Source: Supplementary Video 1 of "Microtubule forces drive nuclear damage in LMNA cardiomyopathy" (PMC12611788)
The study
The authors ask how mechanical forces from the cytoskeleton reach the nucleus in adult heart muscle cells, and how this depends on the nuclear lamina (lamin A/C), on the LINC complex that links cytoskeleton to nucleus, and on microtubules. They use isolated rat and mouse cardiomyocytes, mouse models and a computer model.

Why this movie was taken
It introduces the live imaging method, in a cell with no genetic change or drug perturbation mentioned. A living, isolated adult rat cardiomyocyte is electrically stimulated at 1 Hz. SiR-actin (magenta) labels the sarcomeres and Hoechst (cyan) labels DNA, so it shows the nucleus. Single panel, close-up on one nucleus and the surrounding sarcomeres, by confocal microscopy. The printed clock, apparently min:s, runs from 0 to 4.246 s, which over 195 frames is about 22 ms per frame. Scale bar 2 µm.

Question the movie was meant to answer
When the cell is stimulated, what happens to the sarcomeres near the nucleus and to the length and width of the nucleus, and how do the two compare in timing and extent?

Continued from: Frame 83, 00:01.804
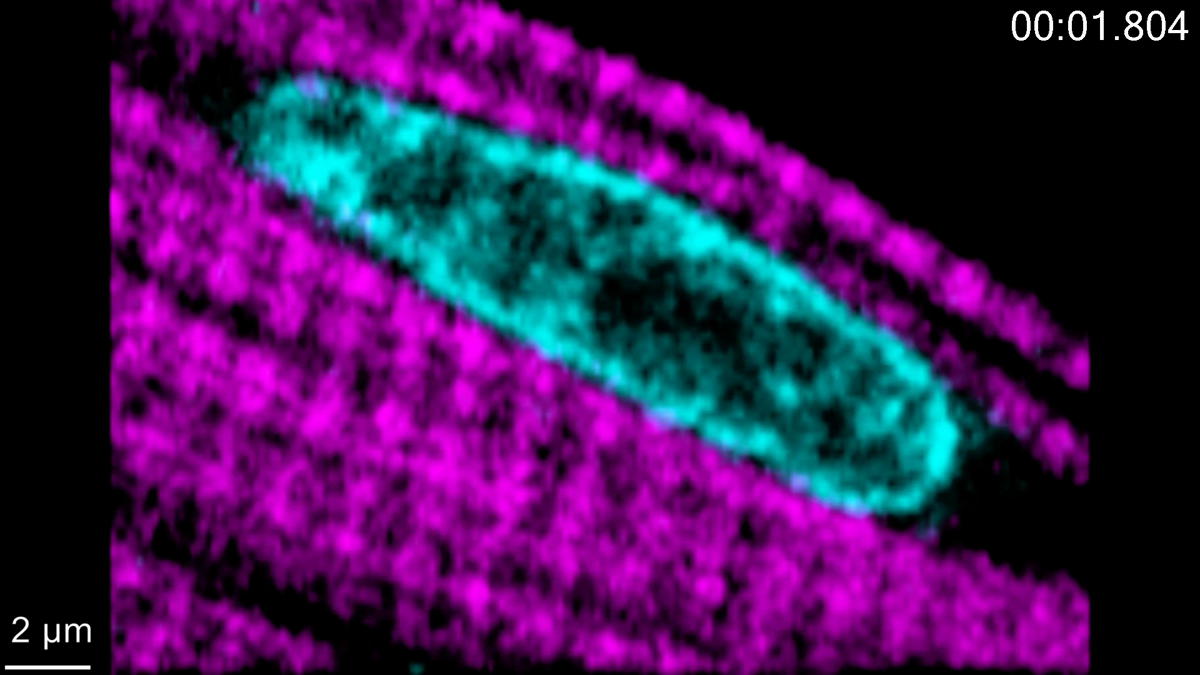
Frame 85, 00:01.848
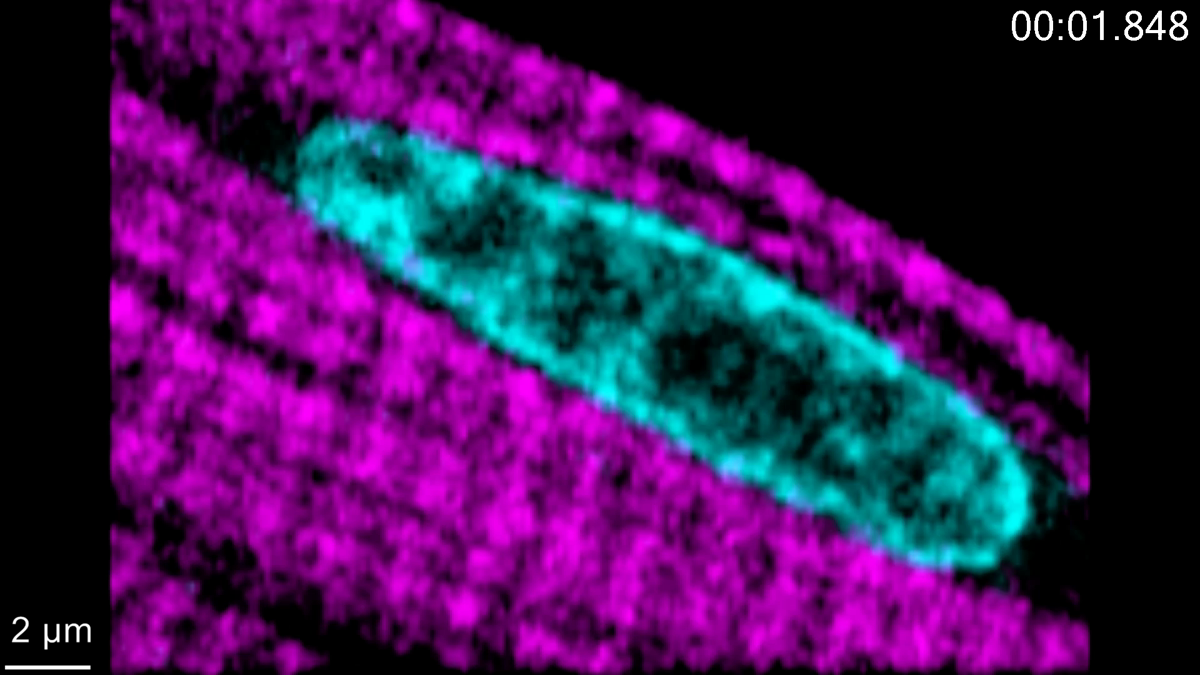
The cell is in the fast phase of relaxation: as calcium presumably falls, cross-bridges detach and titin, with microtubules, helps restore sarcomere length. Actin repeats along the outermost myofibril widen from about 1.6 to 1.7 µm, their resting value within error.

The nucleus re-lengthens to nearly 19 µm and narrows by about 0.1 µm, undoing roughly half of its widening, while it is carried back almost 2 µm. Most of the length seems to return in the first 22 ms, when the leading pole moves about 1.2–1.3 µm and the other 0.5–0.7 µm; over the next 22 ms the poles travel about equally. Line scanning stretches a nucleus moving this way, and allowing for it about 1% of shortening remains at 1.848 s, when the cell also has about a fifth of its slide left.

Nuclear length therefore returns in step with sarcomere re-lengthening and with the sliding of the cell, largely by 0.15 s after onset, as in the first beat. No separate slow nuclear tail is visible, arguing that viscous resistance within the nucleus is small on this timescale. Myofibrils pulling it open could still hide some.

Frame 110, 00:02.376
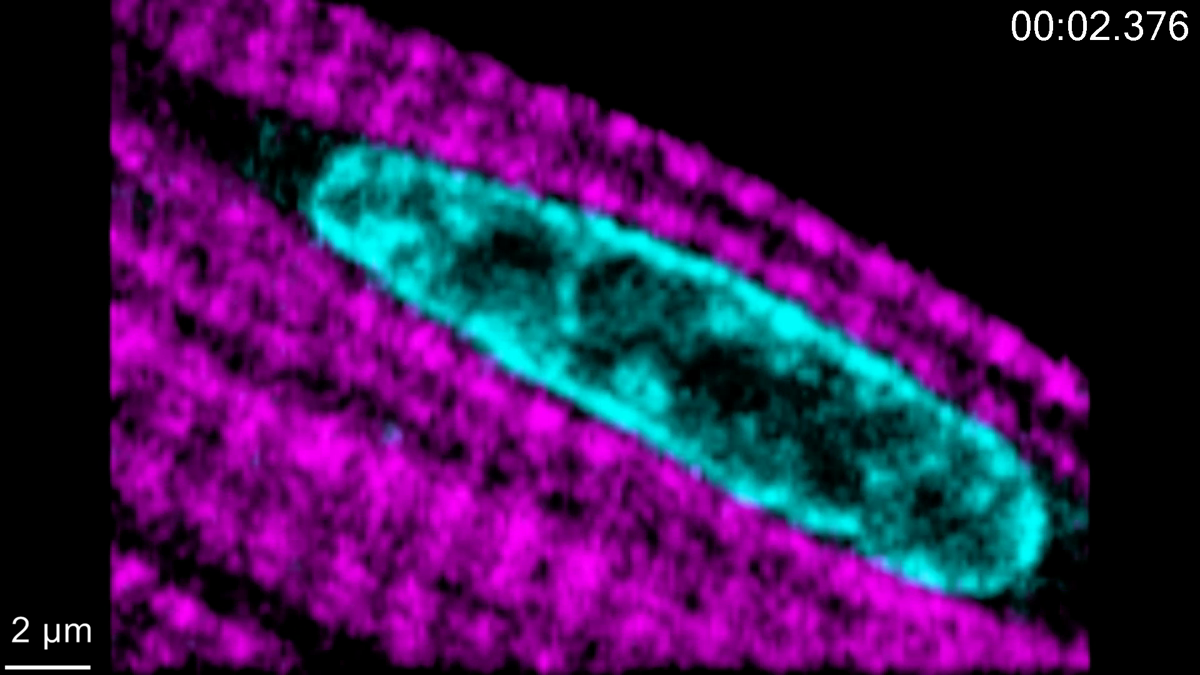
The cell completes its second relaxation and settles into diastole: as the last calcium is presumably cleared and remaining cross-bridges detach, the nucleus and adjacent myofibrils slide about 0.6–0.7 µm farther along the relaxation direction. Most of this is over by about 2.02 s, with only slow creep afterward, repeating the tail of the first beat. The nucleus ends about 19 µm long, so any last recovery of length accompanies the early part of the slide.

The flanking cell edge also shifts roughly 0.5 µm and the nucleus 0.4 µm inward, perpendicular to the fibre axis. A cell that lengthens at constant volume should become thinner, which explains the return to the pre-beat line, but the edge goes on some 0.2 µm past it.

Meanwhile, mostly between about 2.0 and 2.4 s, a chromatin strand between two Hoechst-poor regions sharpens, faint Hoechst-channel patches appear beyond the trailing pole, and the nuclear profile stays about 0.1 µm wider than before this beat. The cell has therefore probably rolled or settled so that a slightly different optical plane through the same nucleus is seen; new chromatin organization or residual compression is less likely. The third twitch is due near 2.68 s.

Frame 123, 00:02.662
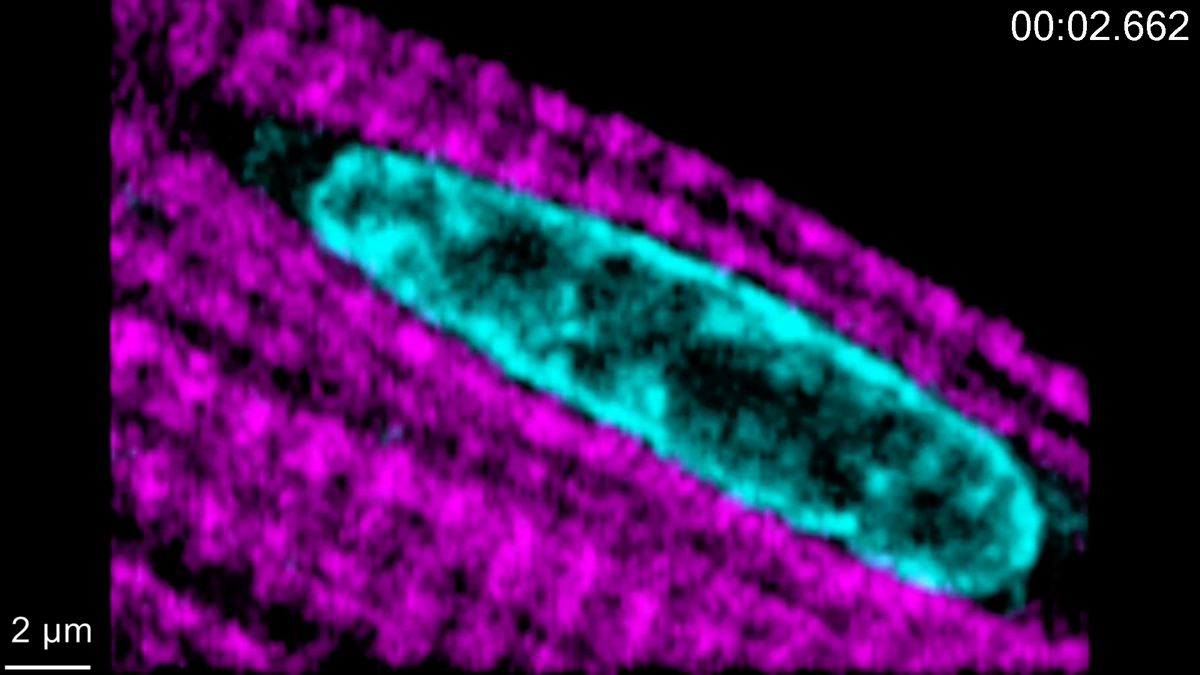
The cell stays in diastole: with cytosolic calcium presumably low, few cross-bridges form, and no twitch appears over these 0.29 s. Actin repeats along the outermost myofibril hold near 1.7 µm, and the nucleus remains about 19 µm long and 4.3–4.4 µm wide. The slow post-beat creep has dropped below the flicker between frames, so sarcomeres and nucleus again reach a shared resting state, with no lengthwise compression accumulating after two beats.

In the last frame, the pole that led both earlier compressions sits roughly 0.1 µm inward while the other stays put. This could be the earliest edge of the third twitch, due near 2.68 s, but is too close to flicker to count as onset.

The chromatin strand flickers in single frames, and is faint at 2.662 s, but it stays in place across the interval as a whole, as do the patches beyond the trailing pole. The new optical plane through the nucleus is therefore being held, with noise varying what each frame shows.

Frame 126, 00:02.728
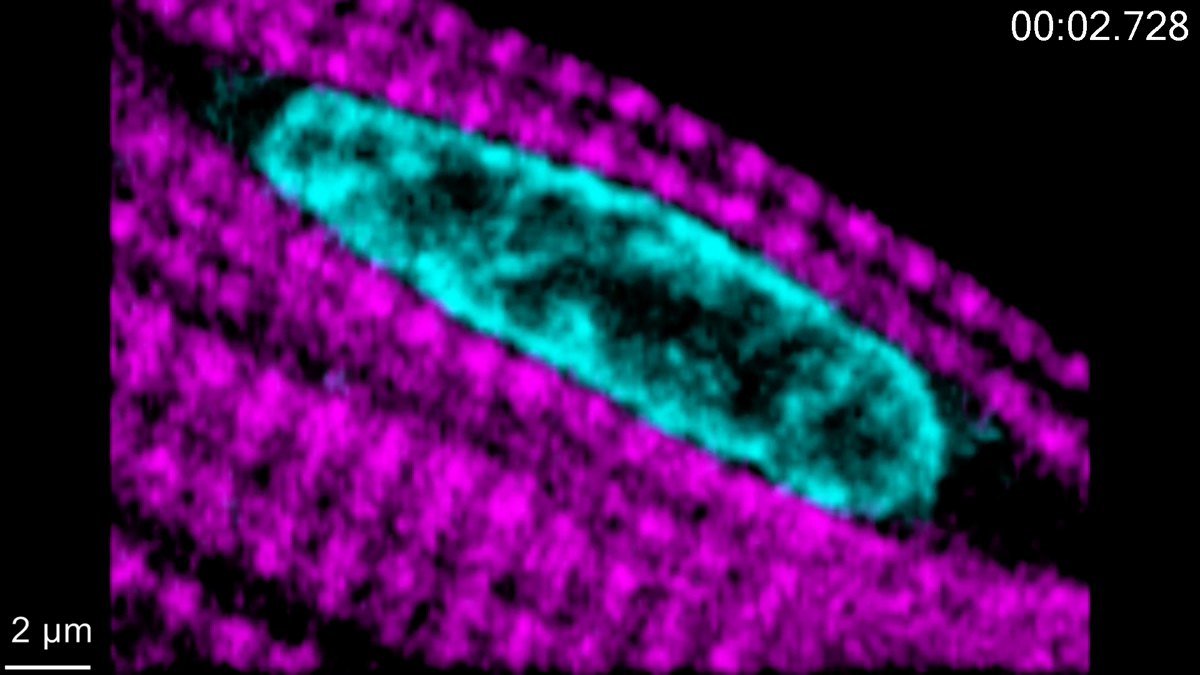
The cell fires its third twitch: it is clearly moving by 2.684 s, again 0.99 s after the previous onset. Calcium has presumably re-exposed myosin-binding sites, and actin repeats along the outermost myofibril close from about 1.7 to 1.55 µm, roughly 9%. The nucleus shortens from about 19 to 18 µm (some 7%) and widens by about 0.05 µm. The leading pole travels nearly 3 µm against 1.7 µm for the other, but unlike in the first two beats its end does not become blunter in the plane now imaged. Two-thirds of the shortening appears in the first 22 ms; line scanning probably accounts for nearly half of that step.

The nucleus shifts about 0.7 µm and the flanking cell edge 0.5–0.8 µm outward, across the fibre axis, as in the first two beats. A movement that returns with every contraction fits thickening of the cell; isolated cardiomyocytes are known to widen as they shorten, close to constant volume (PMC3136939). The edge moves more beside the trailing pole, so some tilting accompanies it. Three similar compressions show no visible fatigue or softening of the coupling.

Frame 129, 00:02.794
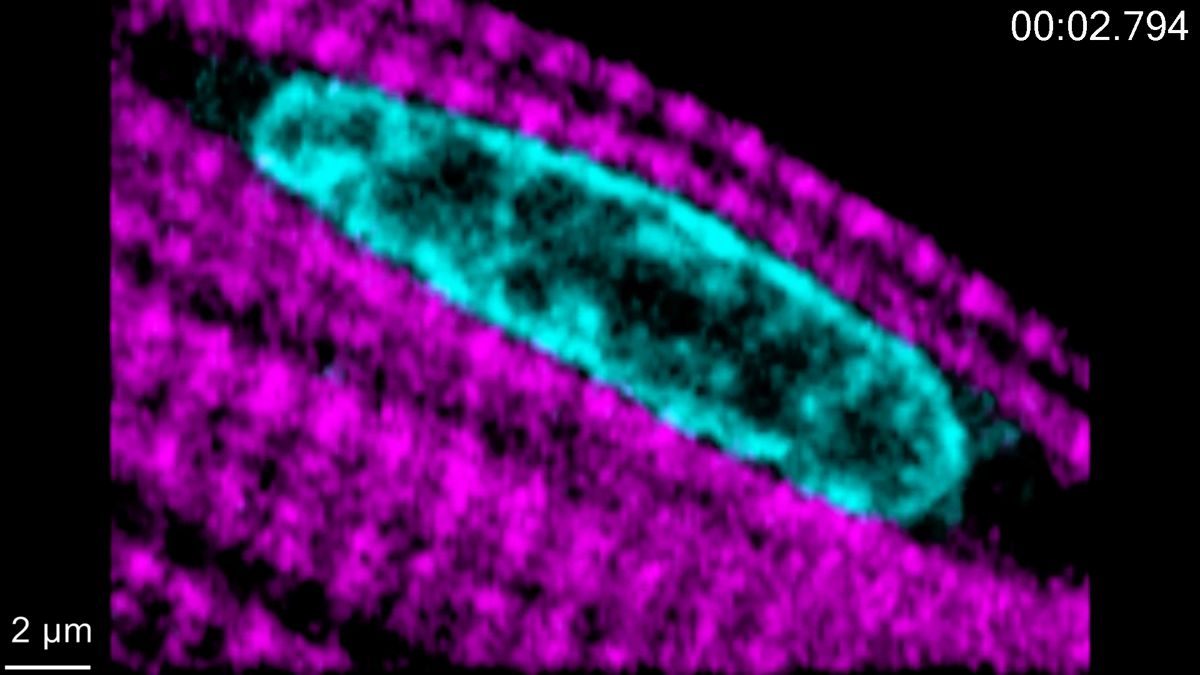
The cell completes its third contraction and starts to relax. SERCA and the sodium-calcium exchanger are presumably pulling calcium below the level that sustains cross-bridges. The nucleus creeps about 0.3 µm farther in the contraction direction to 2.750 s, and only slightly more by 2.772 s. It goes on widening meanwhile, to about 0.1 µm (2–3%) above rest, while its length holds near 18 µm. By 2.794 s it is re-lengthening, from about 18 to 18.5 µm, while actin repeats along the outermost myofibril widen from about 1.55 to 1.6 µm. Sarcomeres and nucleus thus recover in step again, both incompletely, about 0.11 s after onset as in the second beat.

The leading pole moves back about 0.8–0.9 µm in the last 22 ms against 0.2 µm for the other, a gap that line scanning largely explains. Nucleus and flanking cell edge sit another 0.2–0.3 µm outward, and neither this shift nor the widening has yet reversed, so transverse recovery trails the first lengthwise recovery; tilting may contribute.

A small notch in the inner-flank chromatin rim travels with the nucleus in every frame, so it is probably structural, perhaps a shallow lamina fold or a heterochromatin gap.

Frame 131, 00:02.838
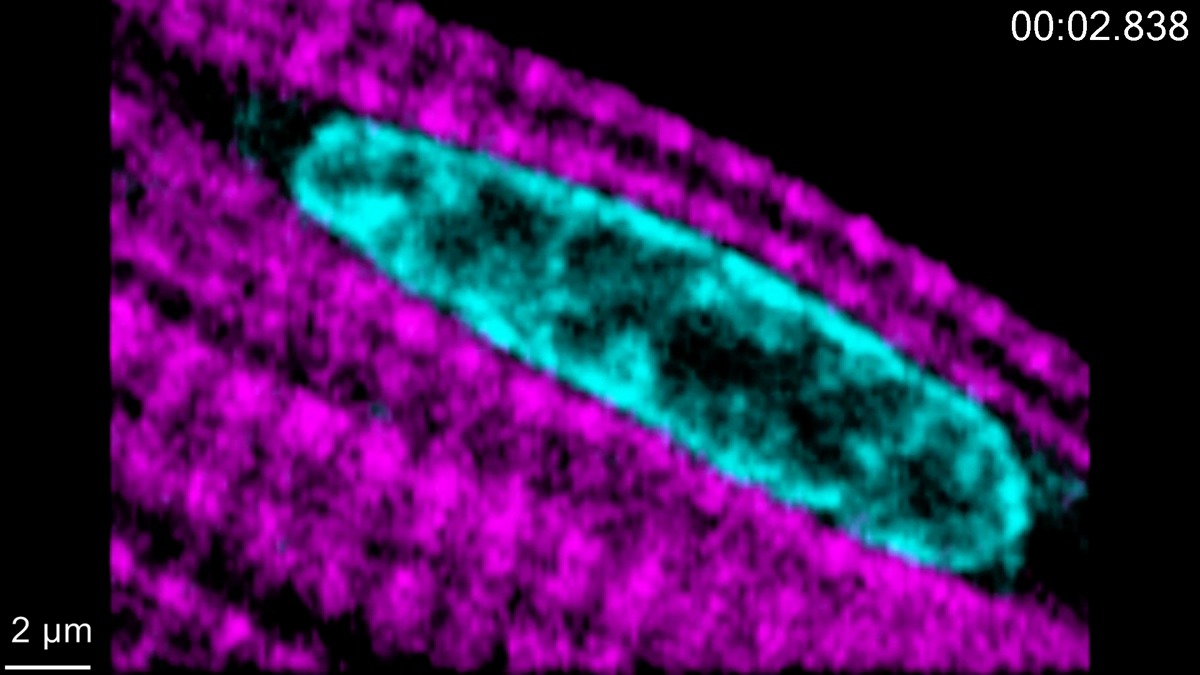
The cell goes through the fast phase of its third relaxation: as calcium presumably falls, cross-bridges detach and titin, probably with microtubules, restores sarcomere length. Actin repeats along the outermost myofibril widen from about 1.6 to 1.7 µm, back to rest within error. The nucleus re-lengthens from roughly 18.5 to 19 µm as the leading pole travels about 2 µm and the other about 1.3–1.5 µm, and its widening falls by about half. Much of the length seems to return in the first 22 ms, but line scanning exaggerates it; allowing for that, about 1% of shortening remains at 2.838 s. Shape again nearly returns about 0.15 s after onset, so three beats show nuclear and sarcomere strain recovering together with no visible slow nuclear tail.

Nucleus and flanking cell edge also move roughly 0.3–0.5 µm inward, across the fibre axis. The transverse shift therefore reverses together with the narrowing, shortly after lengthwise recovery begins, which favours thickening and thinning of the cell with each beat. The edge shifts more beside the trailing pole, so slight rotation probably contributes.

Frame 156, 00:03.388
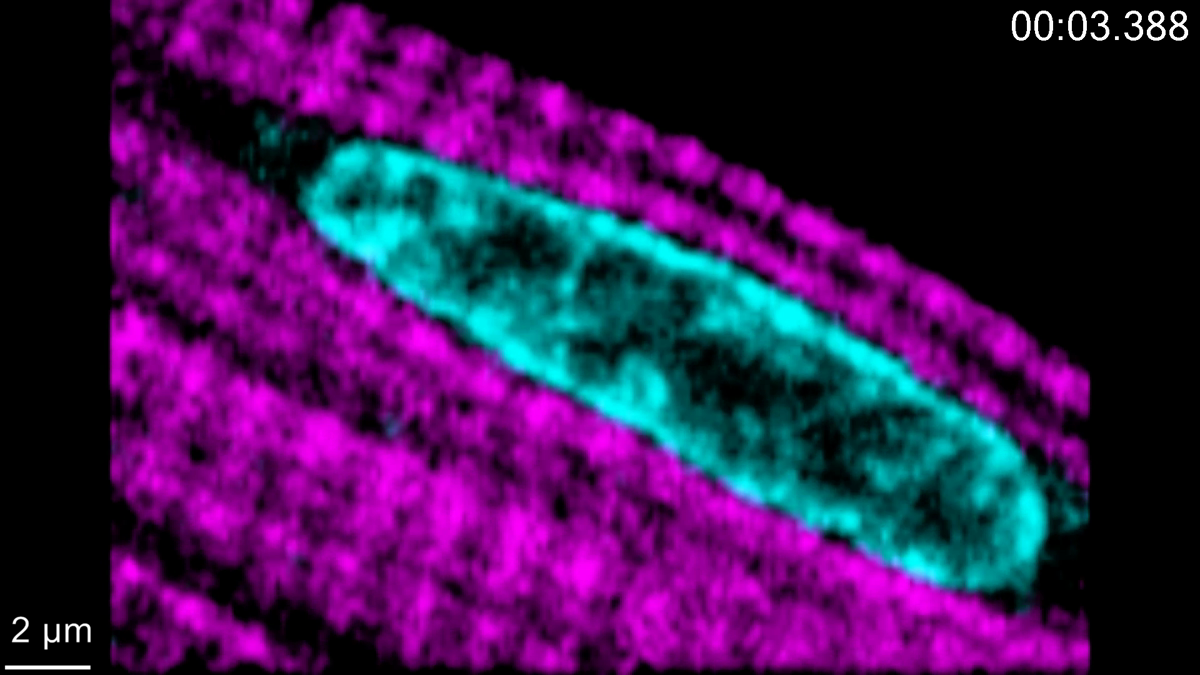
The cell completes its third relaxation and rests in diastole: as the last calcium is presumably removed and remaining cross-bridges detach, the nucleus and flanking myofibrils slide about 0.5–0.6 µm farther in the relaxation direction. Most of this is over by 2.926 s, with little movement after about 3.1 s, so the tail follows the same course as in the first two beats. Both nuclear poles move almost equally and the nucleus stays about 19 µm long, settling at 4.3–4.4 µm wide, its width before this beat. Any nuclear strain left during this tail is under 1%, too small to separate from the slide of the cell.

Nucleus and cell edge also settle another 0.3–0.4 µm inward, across the fibre axis. This fits late thinning of the cell, though slight rotation would look similar.

The chromatin strand remains between the same two Hoechst-poor regions and is still visible at 3.388 s, and the wider nuclear texture matches that before this beat. The strand is probably a stable structure that survives repeated compression, its clarity varying with noise and small focus changes.

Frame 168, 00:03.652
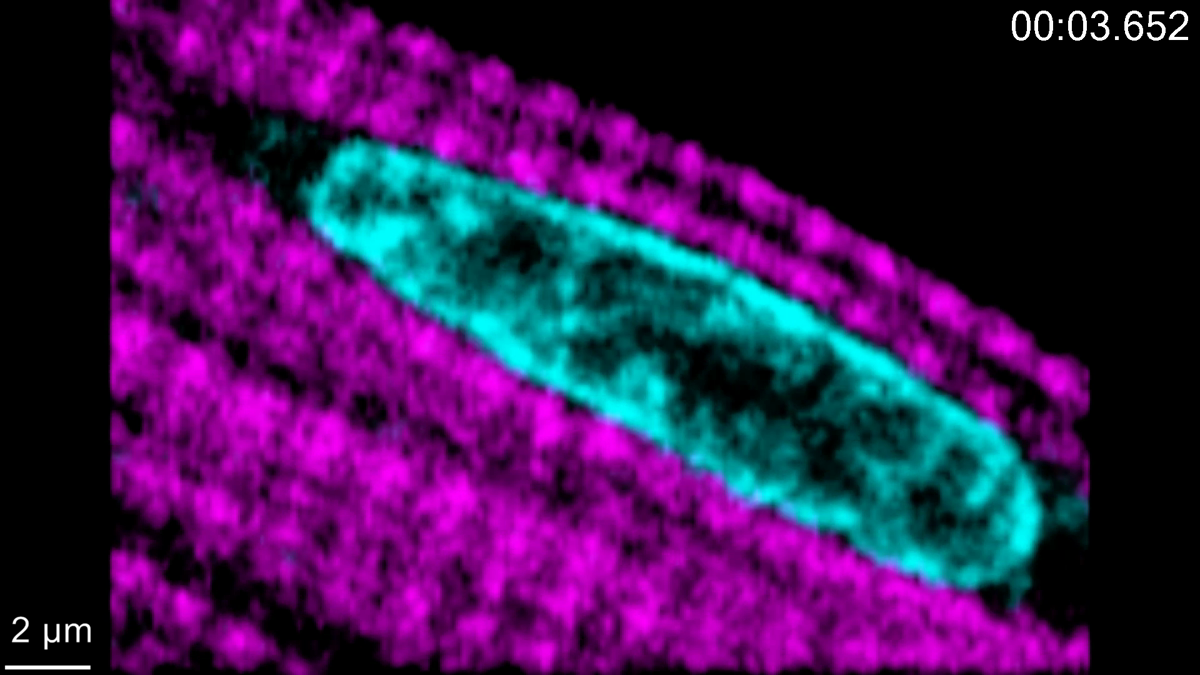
The cell rests in diastole for nearly all of these 0.26 s, with cytosolic calcium presumably low and few cross-bridges formed. Actin repeats along the outermost myofibril hold near 1.7 µm, and the nucleus stays close to 19 µm long and 4.3–4.4 µm wide. The post-beat tail has ended, so three compressions leave no visible residual lengthwise strain in either structure.

In the last frame, the pole that led earlier compressions sits about 0.2 µm inward. A weaker hint appeared at 2.662 s, 0.99 s earlier and one frame before clear motion, so its recurrence makes the first edge of the fourth twitch more plausible than flicker. It remains too small to time, and scanning may simply reach this pole later within the frame. The opposite pole shows no comparable steady displacement. If this is onset, clear shortening should follow by about 3.674 s.

The chromatin strand remains through several frames but fades by 3.652 s, consistent with a stable structure seen with varying clarity.

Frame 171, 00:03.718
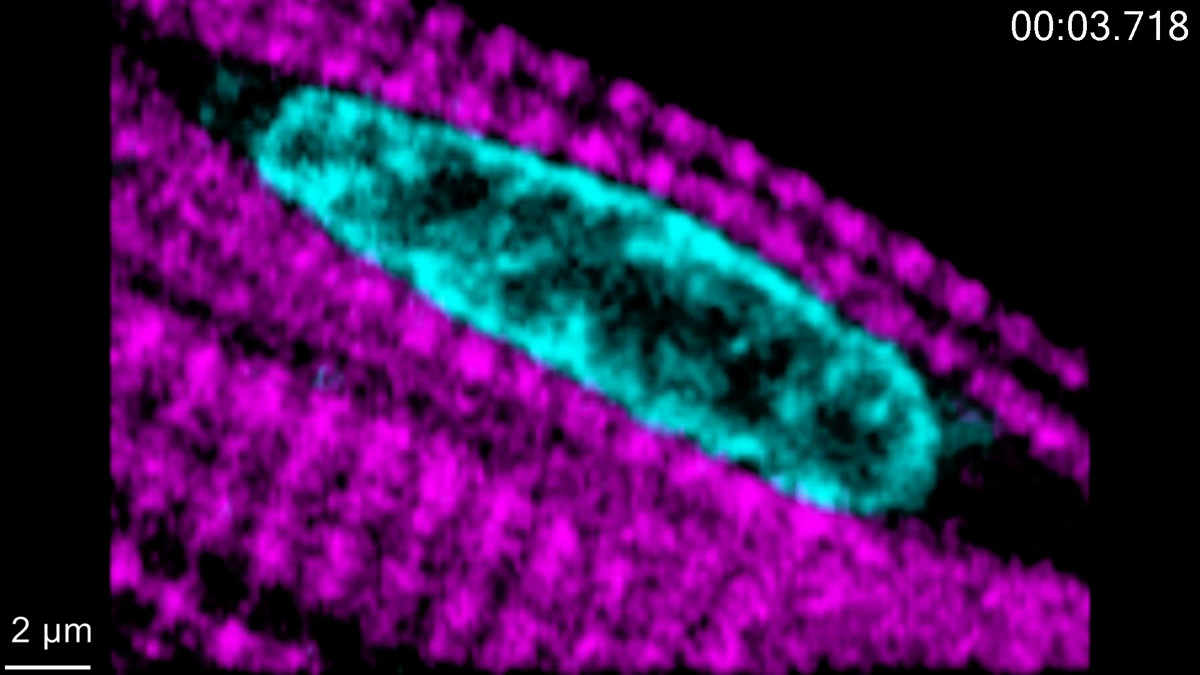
The cell fires its fourth twitch, clearly moving by 3.674 s and again 0.99 s after the last. The small inward step of the leading pole at 3.652 s was therefore probably its first edge. Calcium has presumably re-exposed myosin-binding sites: actin repeats along the outermost myofibril close from about 1.7 to 1.55 µm, roughly 10%.

The nucleus shortens from about 19 to 18 µm (some 7%). About three-quarters of this appears in the first 22 ms, of which line scanning probably adds nearly half. The leading pole travels nearly 3 µm against 1.5–1.6 µm for the other. The nucleus also widens by a little under 0.1 µm, and nucleus and cell edge again shift 0.3–0.6 µm outward, fitting thickening with slight tilt.

Faint Hoechst-channel patches beyond both poles travel with them, so the actin-poor polar cytoplasm moves with the nucleus. They may be mitochondrial DNA or autofluorescent lipofuscin. Such organelle-rich, probably microtubule-rich zones could carry compression end-on, though moving together does not show that they do.

